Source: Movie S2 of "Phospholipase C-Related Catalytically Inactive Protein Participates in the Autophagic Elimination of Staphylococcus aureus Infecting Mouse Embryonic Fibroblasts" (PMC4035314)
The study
The authors infect mouse embryonic fibroblasts (MEFs) with Staphylococcus aureus and ask whether PRIP, a protein that binds the autophagy protein LC3, has a role in how these cells handle the bacteria by autophagy. They compare wild-type MEFs with MEFs lacking both PRIP1 and PRIP2 (PRIP-DKO).

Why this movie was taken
It is the PRIP-DKO member of a pair; a separate movie shows wild-type cells. Live PRIP-DKO MEFs transiently express mRFP-GFP-LC3 and were infected with S. aureus strain MW2; extracellular bacteria were killed with lysostaphin after 1.5 h. LC3 marks autophagosomes. Structures with both GFP and RFP look yellow (autophagosomes); GFP is quenched in acidic compartments, so autolysosomes look red. No separate label for the bacteria is described. Single-panel widefield fluorescence view, imaged every 90 s. The printed clock (h:min:s after infection) runs from 03:00:00 to 06:27:00. The scale bar length is not stated.

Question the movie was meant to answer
What LC3-labelled structures are seen in infected PRIP-DKO cells, and what happens to their colour, shape and number over time?

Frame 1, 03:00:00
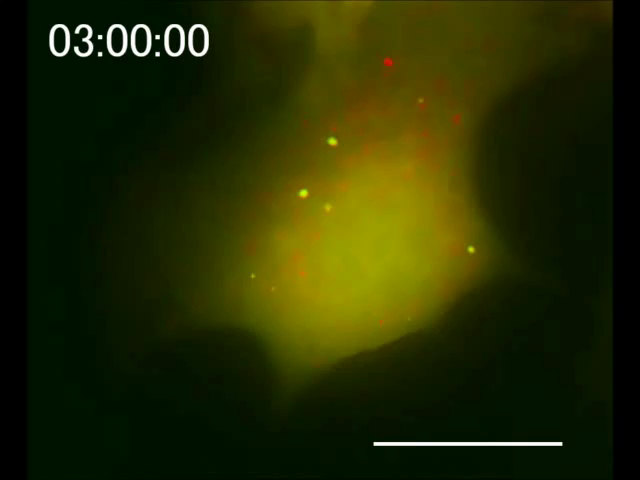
This fibroblast lacks PRIP1 and PRIP2 and has been challenged with S. aureus. Normally, LC3 made in the cytosol is attached to lipid on a growing phagophore membrane, which closes around cargo, here possibly bacteria, and then fuses with lysosomes that acidify and digest the contents. The tandem reporter follows that path: GFP and mRFP shine together in a neutral autophagosome, while acid quenches GFP and leaves mRFP alone in the autolysosome. PRIP binds LC3, so the experiment asks whether the pathway forms, matures or clears its compartments differently without it.

At 3 h, 1.5 h after lysostaphin, most of the reporter is still diffuse and carries both signals, brightest through the thick cell centre, where soluble LC3 in cytosol and nucleus overlaps in widefield. Only a handful of compact puncta carry both signals, consistent with unacidified autophagosomes. One bright and many faint mRFP-only spots, mostly around the cell centre and toward a neighbouring or extended region, suggest that some LC3 has already reached acidic compartments, so basal flux probably works. No large rings are evident. Bacteria are unlabelled, so these puncta could hold bacteria or ordinary cargo, and small reporter aggregates could also mimic autophagosomes.

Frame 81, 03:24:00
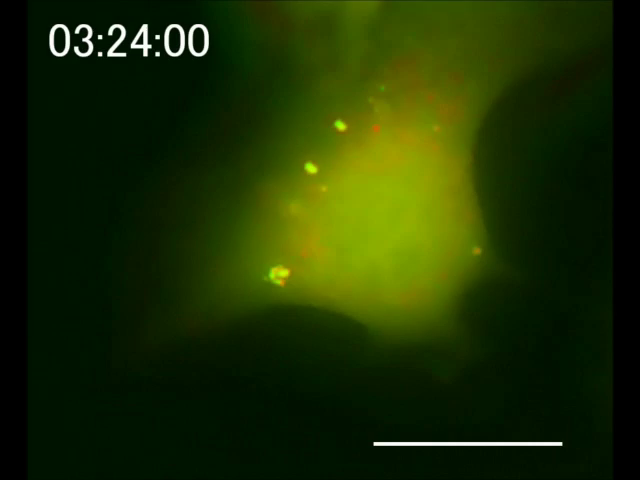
The cell has just coated one large compartment with LC3, probably a vacuole holding bacteria, though they are unlabelled. Beside the cell centre, LC3 is absent at 03:04:30, forms a faint disc at 03:06, shows a rim by 03:09 and is an intense ring by 03:15. The structure is near full size from the start and mainly brightens, so LC3 probably decorated an existing vacuole rather than a membrane growing from a point. In other cells, S. aureus making alpha-hemolysin recruits LC3 to the phagosome membrane (PMC5632962); autophagy or direct LC3 attachment to the vacuole could do this here.

The ring turns angular but keeps its lumen and its GFP through 03:22:30, so LC3 recruitment works without PRIP and acidification is not evident. By 03:24 it has become an irregular cluster of small LC3-positive pieces, suggesting collapse or fragmentation; its mixed-signal fringes could reflect movement between channel exposures. Two compact puncta also retain GFP. Across the whole cell diffuse mRFP falls while diffuse GFP rises slightly, so bleaching and a display or exposure change probably both contribute, and fading mRFP-only spots need not mean lost autolysosomes.

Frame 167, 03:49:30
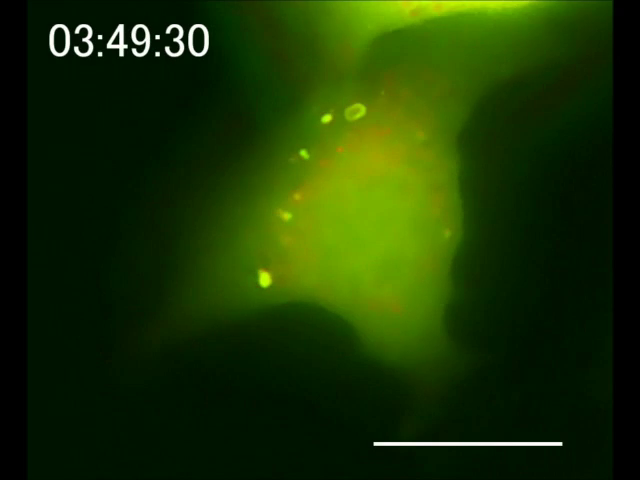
The cell is coating a second large compartment with LC3, so the first was not a one-off. A faint patch at the upper edge of the perinuclear region at 03:24 becomes a disc by 03:25:30 and a thin oval ring by 03:28:30. It then brightens with only modest changes in shape, again fitting LC3 recruitment to an existing vacuole, possibly bacterial; tiny GFP-positive puncta trail from one end at first, so delivery from separate LC3 vesicles is also possible. This ring has lasted 21 minutes, whereas the first kept its ring shape for about 14.

The first compartment's remnants draw together into one compact body by 03:27, which favours collapse over lasting fragmentation. It stays intense in both signals through 03:49:30, as do two neighbouring puncta, so these structures are neither quickly cleared nor visibly converted to mRFP-only autolysosomes. That could mean delayed lysosomal fusion, poor acidification or a leaky membrane. Alternatively, LC3 on the cytosolic face would keep its GFP even around an acidic lumen. Small mRFP-rich spots persist nearby, so some acidic delivery probably occurred, but without wild-type cells the delay cannot be assigned to PRIP loss.

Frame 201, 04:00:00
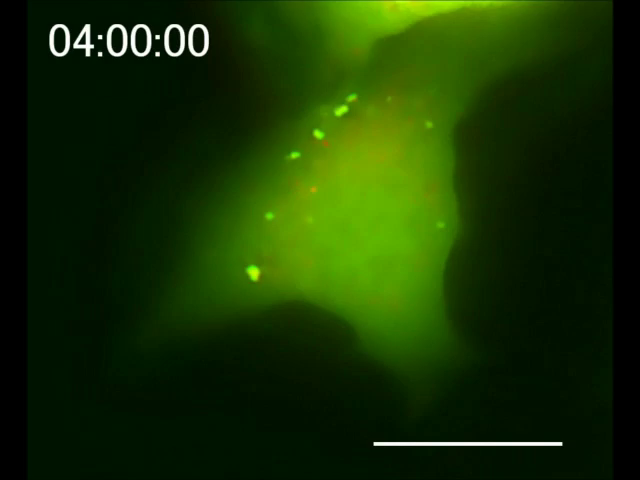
The second LC3-coated compartment has now collapsed like the first, so LC3 coating followed by loss of the open lumen recurs in this cell. Its oval wall buckles into an uneven crescent by 03:51, is still a lumpy ring at 03:54 and crumples within minutes. By 04:00 a compact elongated body and a smaller piece lie in its place. The vacuole may have lost volume through toxin-damaged membrane, or been remodelled by folding and fission. A neighbouring punctum touches it at 03:55:30 but is separate afterward, so fusion is not demonstrated.

These remnants and the first compartment's compact body retain GFP, so collapse need not signal acidification and digestion; LC3 on the outer face could also stay bright. A few small puncta on the opposite side of the cell become clearer, while some mRFP-rich spots persist. The abrupt shift toward GFP at 03:57 includes diffuse reporter, so it probably reflects mRFP loss or exposure rather than widespread deacidification.

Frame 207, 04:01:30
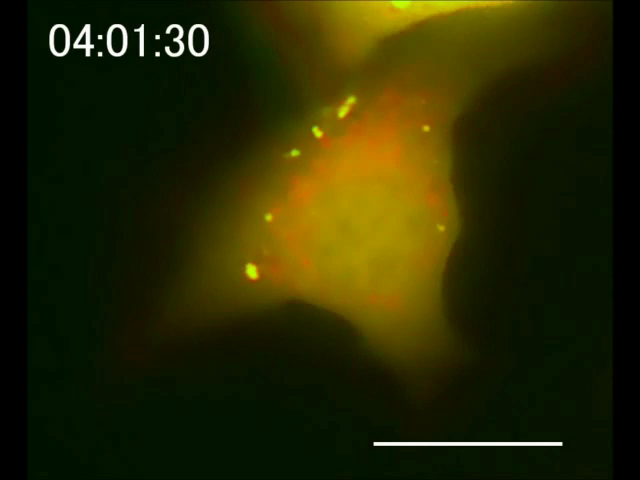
The cell has not switched its autophagy pathway in these 90 seconds. Diffuse LC3 in the cytosol and nucleus, and in the neighbouring cell, turns toward mRFP together with the puncta: nuclear mRFP rises by about four-fifths while GFP drops by a fifth, and mRFP rises even in cell-free areas. Acidification cannot raise mRFP, so this is a change in exposure or display.

The stronger mRFP signal reveals hazy mRFP-rich patches around the nucleus, several of them where faint ones lay before. They are probably clustered lysosomes and autolysosomes that were masked rather than newly formed, which supports some acidic delivery without PRIP. The first compartment's compact body and the scattered puncta still carry GFP, so they remain unconverted. The two pieces of the second compartment now lie end to end as one elongated body, perhaps still tethered or drawing together, but fusion is not resolved.

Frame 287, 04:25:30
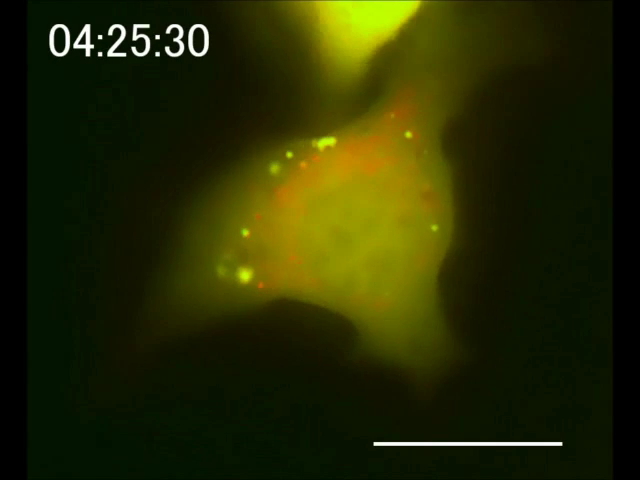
The cell keeps its LC3-coated remnants without visibly acidifying or clearing them, and completes no further large LC3 ring over these 24 minutes. The second compartment's pieces stay together as one lumpy body at the cell margin, bending and shifting but never reopening. The first compartment's body also retains GFP about an hour after its collapse. This strengthens the case for stalled maturation, a leaky membrane or LC3 on the outer face, though wild-type cells are needed to blame PRIP loss.

The cell also starts to place LC3 just outside the first body. A faint LC3-positive arc reaches outward at 04:13:30, a GFP-positive patch sits there from 04:16:30, and a second joins it by 04:25:30. In other cells, S. aureus alpha-hemolysin induces dynamic LC3-positive tubules (PMC5632962), so the arc may be a tubule, or membrane beginning to collect LC3. One neighbouring punctum spreads into a faint broad disc at 04:04:30 to 04:07:30, is compact at 04:13:30 and turns hazy again, so condensation may be reversible, although focus drifts then too. Small mRFP-rich spots lie close to both remnants without replacing them, so lysosomes may be nearby, but fusion is not shown.

The margin facing the bright neighbour draws inward, carrying nearby puncta with it, and by 04:25:30 the neighbour has changed shape abruptly; ordinary fibroblast motility could explain both. Diffuse LC3 drifts back toward GFP as mRFP fades, so the matching shift in puncta is not deacidification.

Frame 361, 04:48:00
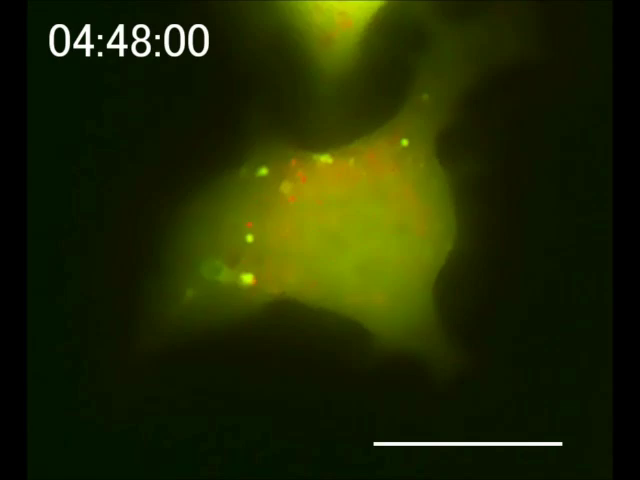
The cell is now coating a third large compartment with LC3, right beside the first one's compact body. The faint GFP-positive patches there were probably its beginning: two arc around a shared space by 04:28:30, close into a pale ring by 04:33, blur at 04:36, and form a clear ring again at 04:40:30 to 04:43:30. Unlike the first two, this coat is assembled from separate pieces, as if a growing membrane or several LC3 vesicles were wrapping something, and it stays much weaker. By 04:48 it is a dim disc, seemingly linked to the compact body by a short LC3-positive bridge. It may hold bacteria, or be a swelling of the old compartment. A dark space that excludes the diffuse reporter, probably another vacuole, lies alongside and stays uncoated, so the cell does not coat every vacuole.

A hazy dual-signal patch is visible near the upper nuclear edge from about 04:33, with mRFP-only spots gathering around it. Lysosomes or autolysosomes may be docking there, but fusion is not resolved. The second compartment's remnant flattens along the retracting margin and dims, while still retaining GFP, so any clearance is partial and acidification remains unproven.

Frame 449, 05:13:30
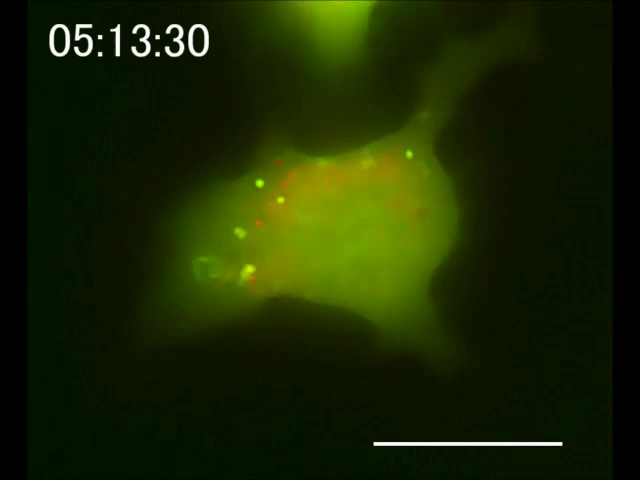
The cell keeps forming LC3-coated compartments, and the products still carry GFP. The third compartment's coat strengthens into a clear ring by 05:00, turns angular by 05:06, and is dim and uneven by 05:13:30. It has stayed open far longer than the first two, and its link to the first compartment's body has faded. A fourth, near-full-size ring becomes just visible beside the base of the long extension from about 04:55:30 and is complete, though very faint, from 05:01:30 to 05:12. A smaller LC3 ring near the upper nuclear edge at 04:52:30 soon blurs into a patch that persists. The cell is thus working on several compartments at once, with very different amounts of LC3.

The first body loosens into two or three pieces from 04:54, which draw back together by 05:13:30, so it is probably a cluster of vesicles rather than one fused organelle. The hazy patch by the nuclear edge shrinks to a compact GFP-positive punctum by 04:57, repeating the earlier condensation on a smaller scale. The mRFP-only spots beside it, and beside the first body, do not replace either, which suggests that lysosomes can come near without GFP being quenched. The second compartment's remnant has nearly faded too, perhaps through LC3 release, digestion or loss of focus.

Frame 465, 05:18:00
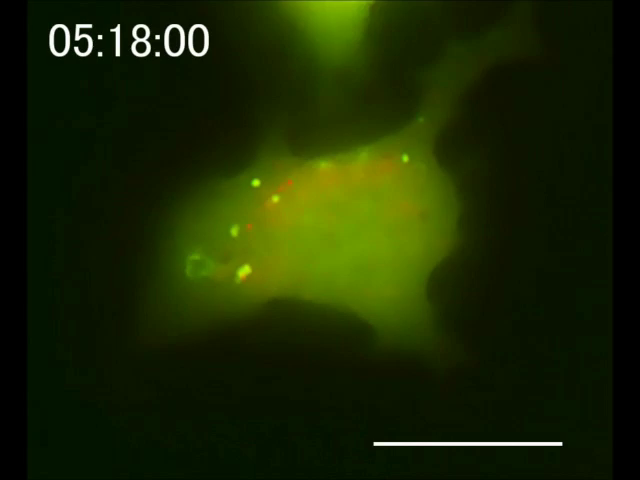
The third compartment keeps its open lumen and LC3 coat, so the dim, uneven look at 05:13:30 was not the start of collapse. Its wall is a patchy ring again by 05:16:30 and still at 05:18, with brighter LC3 spots that may be small vesicles or folds on the membrane. The coat remains GFP-rich, with no sign of conversion. A faint haze lies between it and the first compartment's body, with some GFP as well as mRFP, so some connection or traffic between them remains possible. The faint fourth ring drops out of view, either losing its LC3 or slipping out of focus.

The first body's pieces pack into one compact, elongated cluster. An mRFP-only spot overlaps its lower edge at 05:15, 05:16:30 and 05:18, as such spots have done on and off since the body formed its cluster. This could be a lysosome docking or the start of fusion, but widefield overlap or movement between channel exposures could look the same, and the body keeps its GFP. The other GFP-positive puncta also persist unconverted while drifting slightly.

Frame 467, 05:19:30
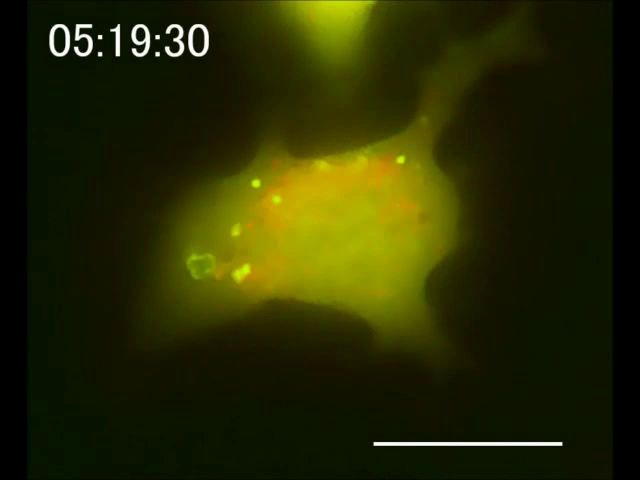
The cell keeps its third compartment open and LC3-coated, and nothing visibly acidifies in these 90 seconds. The coat now resolves as a nearly continuous, scalloped wall around a clear lumen, probably through sharper focus or a brighter display as much as added LC3. The lobes could be folds in a slack vacuole membrane or small vesicles attached to it. The wall stays GFP-rich, so there is still no sign of conversion.

The first compartment's body shows two lobes pressed together, fitting a cluster of vesicles. The mRFP-only spot that overlapped its lower edge is no longer distinct, but the surrounding mRFP has risen enough to hide it, so this neither shows fusion nor shows that the spot has left. The body keeps its GFP.

Diffuse LC3 in this cell and its neighbour jumps toward mRFP together, as at 04:01:30, so the clearer perinuclear mRFP-rich patches are probably existing lysosomes and autolysosomes unmasked by exposure or display.

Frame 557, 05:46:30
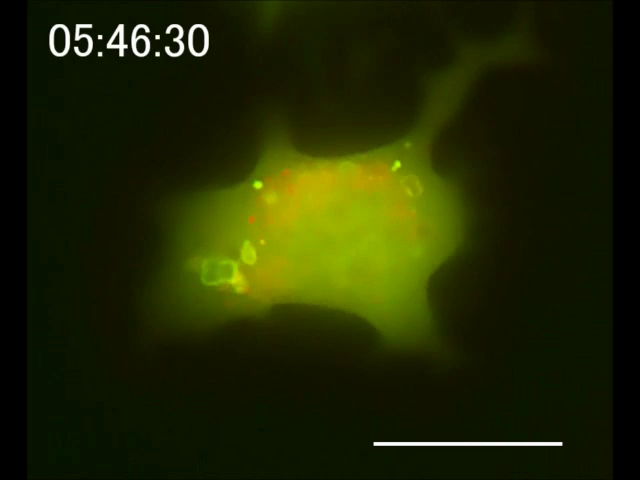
The cell strengthens its LC3 coats, brightening the fourth and adding a fifth while the third stays open. The fourth compartment, beside the base of the long extension, reappears as a ring by 05:27 where the faint one lay before, is clear by 05:34:30 and becomes patchy without collapsing; it had probably lost LC3 or focus for about 12 minutes. Near the first compartment's body, a faint disc at 05:28:30 gains a thin rim by 05:31:30 and brightens into the fifth. It appears near full size, again favouring LC3 recruitment to an existing vacuole, perhaps bacterial or damaged. The small compartment at the upper nuclear edge, probably the one first ringed at 04:52:30, also shows an open centre from 05:28:30.

The third compartment is two-lobed by 05:34:30 and by 05:39 an LC3-positive partition separates two chambers, from partial division, infolding or contact between two vacuoles. It now abuts the first body, which has dimmed and loosened. Membrane could be passing between them, but fusion is not resolved. A compact punctum by the nuclear edge also reverts to a hazy patch, so condensation may be reversible, or it has left focus.

All the coats retain GFP, and the first body dims in both signals together, while mRFP-only spots persist separately, so initiation clearly outpaces visible conversion. The mRFP surges at 05:25:30 and 05:33 include diffuse reporter, blur the mRFP image and reverse, so they are not acidification.

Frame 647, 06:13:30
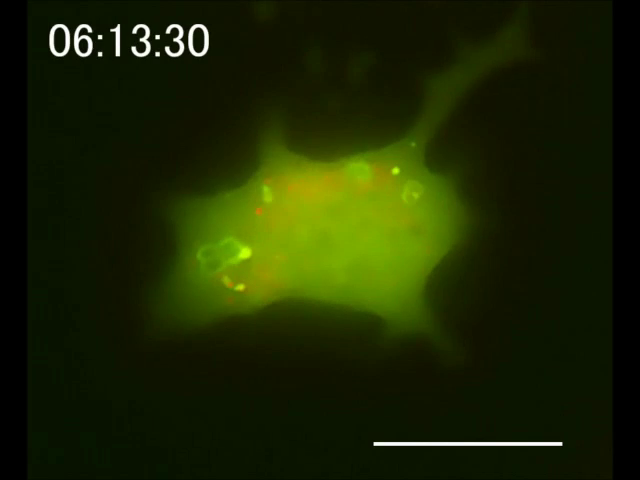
The cell has condensed its fifth LC3-coated compartment and is enlarging a sixth, so recruitment and collapse are still running side by side. The fifth's ring meets the third compartment by 05:51, narrows at 05:55:30 and is a compact, GFP-rich body by 06:00. That body then presses against the third's wall, suggesting tethering or fusion, though widefield cannot show mixing. The third keeps its two chambers and lengthens. At the upper nuclear edge, the small LC3-coated compartment that opened by 05:28:30 grows and brightens from 05:55:30 into the sixth, while the fourth stays open and gains brighter internal LC3, perhaps folds.

The first compartment's remnant pulls out into a strand by 05:57 and, by 06:00, separates from the third as a short chain of pieces. An mRFP-rich spot marks the junction of the third and fifth at 06:00 to 06:01:30 and is gone by 06:03, and mRFP-rich material lies between the chain's pieces at 06:10:30 and 06:13:30. These could be local lysosomal fusion or close apposition, but the chain and the fifth's body retain GFP. The hazy perinuclear patch recondenses by 05:54, then meets its neighbouring punctum by 06:09 and becomes an elongated body, suggesting clustering. The 06:09 mRFP surge includes diffuse reporter and reverses, so it is not acidification.

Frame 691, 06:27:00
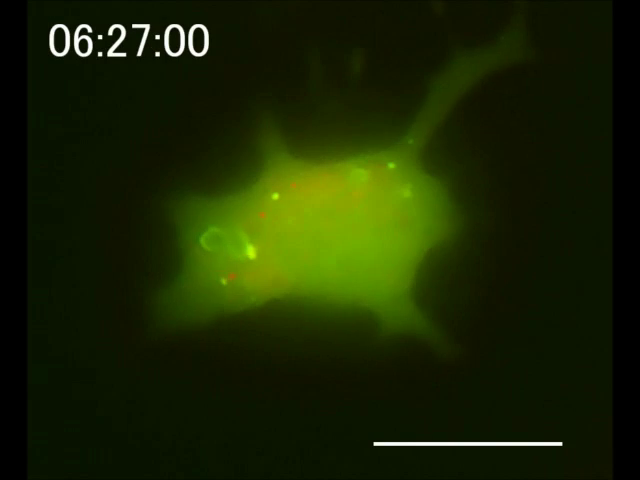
The cell has now condensed its fourth LC3-coated compartment, which had stayed clearly open since 05:27, about 50 minutes, and was faintly outlined from about 05:00. Its ring is still visible at 06:18 but becomes a solid patch by 06:19:30, then a bright, lumpy body that remains GFP-rich before dimming at 06:25:30 and 06:27. Long persistence followed by quick collapse suggests a vacuole that suddenly loses volume or is remodelled; the late dimming could be LC3 release or focus, which slips at 06:22:30.

The third compartment still has two chambers with the fifth's condensed body against one of them; by 06:25:30 one chamber keeps a clear rim and the other's coat is fading. The sixth keeps its weak coat. The elongated pair by the nuclear edge is a single compact GFP-positive punctum by 06:27, through merging, loss of one partner or focus.

At the first compartment's remnant, one GFP-positive piece drops out of view after 06:24, leaving another with an mRFP-only spot beside it. The lost piece goes in both signals, and mRFP-rich material was already near the surviving piece, so movement or focus is likelier than acidification. Overall, this PRIP-deficient cell repeatedly recruits LC3 and condenses compartments, while no clear conversion to mRFP-only is seen; only the wild-type comparison can link that to PRIP loss.

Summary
Cells attach LC3 to autophagic membranes and to some damaged vacuoles; fusion with lysosomes then acidifies the lumen and quenches GFP inside it. At 03:00 this PRIP-deficient fibroblast holds mostly diffuse LC3, a few dual-signal puncta and scattered mRFP-only spots. It then coats six compartments. The first is a disc at 03:06, a ring by 03:09 and collapsed by 03:24; the second is a ring by 03:28:30 and collapsed by 04:00. The third is pieced together from patches between 04:16:30 and 04:33, has two chambers from 05:39 and is still open at 06:27. The fourth is faintly outlined from about 05:00, clear from 05:27 and condenses at 06:19:30. The fifth appears at 05:28:30 and condenses by 06:00. The sixth, probably a small ring first seen at 04:52:30, enlarges from 05:55:30. Several coats brighten at near full size, which suggests LC3 recruitment to existing vacuoles, possibly bacterial. Rings and condensed bodies keep GFP, while mRFP-only spots stay small and separate.

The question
The infected cell shows small dual-signal puncta, large LC3 rings, lumpy condensed bodies and small mRFP-only spots. Large rings go from none at 03:00 to several at once; some collapse (03:24, 04:00, 06:00, 06:19:30) and others stay open. Their GFP persists, and no ring or body clearly becomes mRFP-only. The first body, followed for more than two hours, loses mRFP and GFP roughly together. Whole-cell shifts, as between 04:00 and 04:01:30, include diffuse LC3 and are not acidification. The paired wild-type movie also forms LC3 rings, but one coated by about 03:30 condenses near 04:20 and loses essentially all its GFP by 04:30 while its mRFP holds, then stays mRFP-only to the end at 06:15. Other wild-type rings keep GFP. The pair therefore points to blocked or delayed acidification after LC3 recruitment in the mutant, not failed recruitment. With one main cell of each genotype and unlabelled bacteria, neither a PRIP-dependent defect nor bacterial capture is proven here.

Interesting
First, condensation and acidification come apart. In the wild-type cell a collapsing ring loses GFP within about ten minutes; in the mutant, four collapses leave GFP-bright bodies. Lysosomal fusion or acidification may fail after collapse. In other cells, alpha-hemolysin leaves LC3-positive S. aureus phagosomes non-acidic (PMC5632962), so membrane leakage is an alternative. I am fairly sure of the contrast between these two cells, not of its generality. Test it with LAMP1, a luminal pH sensor, syntaxin 17, PRIP re-expression and many cells.

Second, LC3 coats some vacuoles at near full size, but builds the third from patches, while a neighbouring reporter-free space stays uncoated. Direct attachment to damaged vacuoles, which elsewhere needs the ATG16L1 WD40 domain (PMC5813257), and phagophore wrapping may both occur. I am moderately sure of the pattern, but not the mechanism. Test it with labelled bacteria, galectin-3, and cells lacking FIP200 or carrying an ATG16L1 WD40 mutation.

Third, coated vacuoles have very different lifetimes: about 14 minutes as a ring for the first, at least 50 for the fourth, yet collapse takes only minutes. Toxin leakage or membrane remodelling could trigger it. I am fairly sure of the collapse, unsure of the cause. Test it with a fluid-phase dye, toxin-deficient bacteria and confocal volumes.

